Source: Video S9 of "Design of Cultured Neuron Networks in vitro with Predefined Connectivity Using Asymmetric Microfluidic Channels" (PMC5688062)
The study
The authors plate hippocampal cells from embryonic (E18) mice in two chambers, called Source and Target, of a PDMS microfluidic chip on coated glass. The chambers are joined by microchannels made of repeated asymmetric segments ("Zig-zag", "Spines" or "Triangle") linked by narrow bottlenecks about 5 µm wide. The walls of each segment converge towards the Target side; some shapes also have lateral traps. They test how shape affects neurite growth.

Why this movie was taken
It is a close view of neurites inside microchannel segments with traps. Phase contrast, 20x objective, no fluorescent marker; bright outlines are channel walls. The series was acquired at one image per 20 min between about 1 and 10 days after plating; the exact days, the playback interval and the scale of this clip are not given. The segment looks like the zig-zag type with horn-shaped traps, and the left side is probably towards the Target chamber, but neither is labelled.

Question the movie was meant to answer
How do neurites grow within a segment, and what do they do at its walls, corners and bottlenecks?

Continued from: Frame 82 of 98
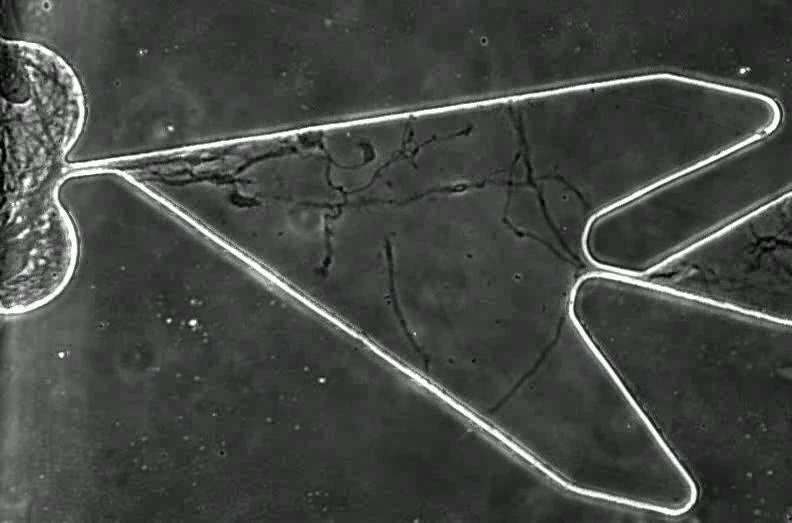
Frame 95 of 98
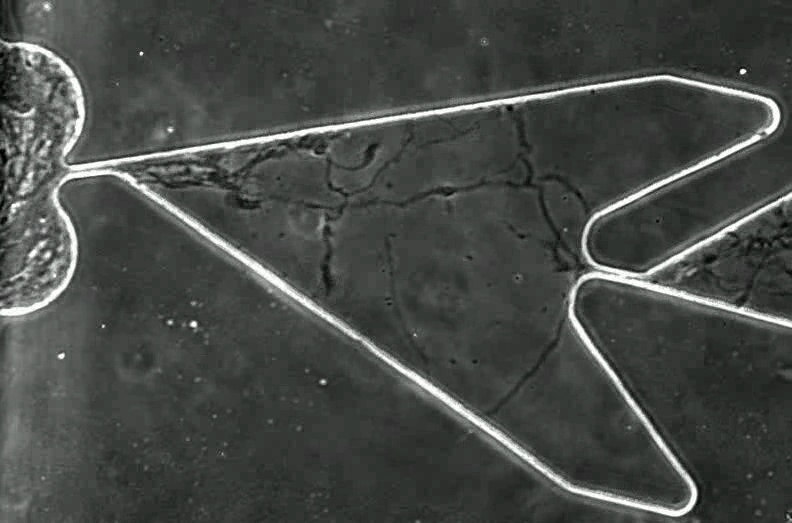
The neurites are consolidating one shared path, making contact across the segment and giving up some side routes. The older open-floor neurite darkens until it runs continuously from the fork to the strands at the far bottleneck. Neurites from the two ends may have bundled along it; in mouse olfactory explants, axon shafts zipper together into bundles (PMC5478281). Thickening of one shaft would look similar. Its swelling slides a little farther and then barely moves.

The near-wall arm's forward branch reaches the upper strand in the first image and stays linked to it as a thin thread for about ten images, joined midway by a second process from the wall. The link then thins and pulls short.

The third entrant's shaft pales along its whole length, leaving beads on the glass. Meanwhile a dark, frayed tip comes out of the far mouth and repeatedly extends and refolds beside that old track. It looks like a new growth cone arriving, although a shaft collapsing back to the mouth could leave a similar tuft. The process that left the opposite wall pales without its tip moving, so it is thinning rather than clearly withdrawing. The left arm's downward branch lengthens slowly.

In the neighbouring segment the mesh grows denser, so more neurites are arriving.

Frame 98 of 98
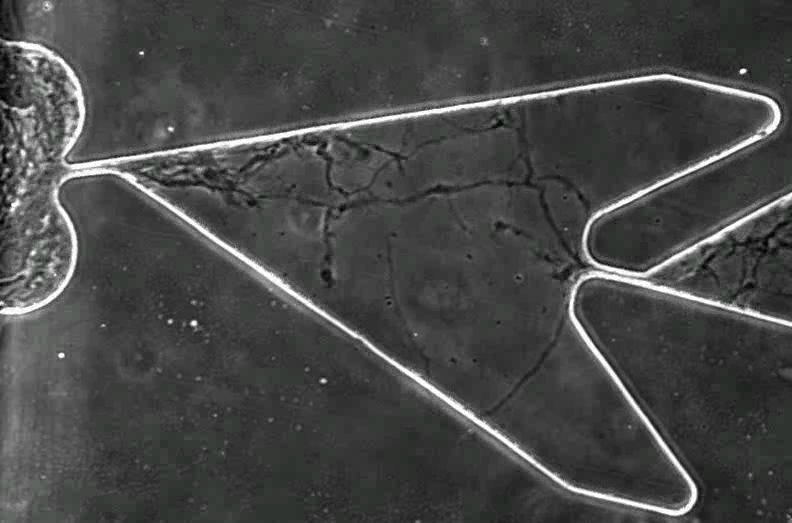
The neurites keep exploring from their tips while the shared shaft holds, so the network is still remodelling when the movie ends. Most changes appear in a single step midway, so a recording gap may hide their order. The near-wall arm's curled branch opens out into a forked process meeting the forward branch. That branch, which had drawn short of the upper strand, ends beside it again in a dark tuft, probably renewed contact between neurites from opposite ends, though not evidence of a synapse. The downward branch gains no length; its end swells into a bulb, as a stalled or retracting tip might. The coiled knob loosens into frayed processes that run onto the shared shaft, which itself has put out a thin new side branch beside its swelling.

At the far mouth, dark frayed tips now lie at the opening, partway along the third entrant's old track and at its end, where the beads have become a branched tuft. Growth cones probably keep entering and reuse that track, though a faint surviving process could also have regrown.

Neurites have passed both bottlenecks, and neither trap holds a clear one. Here, adhesion to glass and other neurites seems to matter alongside wall guidance.

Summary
Embryonic hippocampal neurons outside the view send neurites into the segment. Actin-rich growth cones explore, and microtubules presumably consolidate favoured headings. Times are frame numbers: 98 frames would span about 32 h if each were one 20-min image, but that is unconfirmed.

From frame 1, a fan of neurites occupied the left, narrow end. Until about frame 53 its tips mostly probed and advanced slowly. One neurite crossed open floor, surged by frame 54, turned sharply at frame 56 and appeared to touch the rounded corner between the upper trap and the far bottleneck at frame 57. Meanwhile neurites approached through the neighbouring segment. By frame 58 two strands ran from the far bottleneck to the long walls, and from frame 63 a third visibly grew in. Neurites from the two ends met at frames 78–83; one shared shaft, pale since frame 58, darkened again by about frame 85, and a probable new growth cone emerged from the far mouth from frame 86. Neither trap held a clear neurite at the end. Abrupt steps at frames 53–54, 57–58 and 96–97 probably include recording gaps, and focus changes limit what can be said about fine processes.

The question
The movie answers it partly. Neurites grow within the segment by exploration, pauses and bursts, often across open floor without a wall (frames 15, 34, 54–56). Walls steer them weakly here: one arm stays near the long wall (frames 7–56), and the lower strand's tip creeps along the opposite wall and then leaves it (frames 60–73), but halos hide contact. In the same group's Video S10, by contrast, a neurite entering from the wide end meets a long wall and runs along it to the next bottleneck; in other PDMS channels axons also tend to follow edges and avoid sharp turns (PMC11497309). At corners, one growth cone bends before visible contact (frame 56) and then appears to touch the trap's rounded corner; later strands from the far mouth cross open floor instead of lining the traps (frames 58–98). Far-end neurites have passed their bottleneck by frame 58, though only the third is seen emerging; left-end neurites were already inside at frame 1. No left-end neurite is seen leaving by the far bottleneck, although the one at the corner lies beside it and the wall hides its end. The traps go untested here: in a related chip they are meant to gather target-side axons (PMC8229331), and in Video S10 processes do come to lie in one. One segment with unlabelled sides cannot establish directional selectivity.

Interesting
1. The open-floor shaft paled and beaded in one step at frame 58 but stayed traceable, then darkened into a continuous strand by about frame 85. Far-end neurites may have used it as a track and bundled with it; thickening of one shaft is an alternative. A swelling slid along it from frame 76, just before the third entrant touched it, so it may have been moving cargo rather than a growth cone. Confidence is moderate. Label the two chambers with different fluorescent proteins and block adhesion molecules such as L1 or NCAM.

2. The growth cone turned sharply at frame 56 before visible wall contact, when neurites were near the opposite mouth. Unseen filopodia, local adhesion or a diffusible cue could explain this. Confidence in the turn is high, in any cue low. Image actin live, and repeat with the far chamber empty or with flow imposed.

3. The strands in the left lobes, distinct at frame 56, look granular at frame 98. This could be crowding, degeneration or focus. In Video S10 the lobes turn granular in the same way while neurites in the adjoining segment go on multiplying, which favours crowding. Confidence is low. Check with tubulin staining, a viability dye and focal stacks.

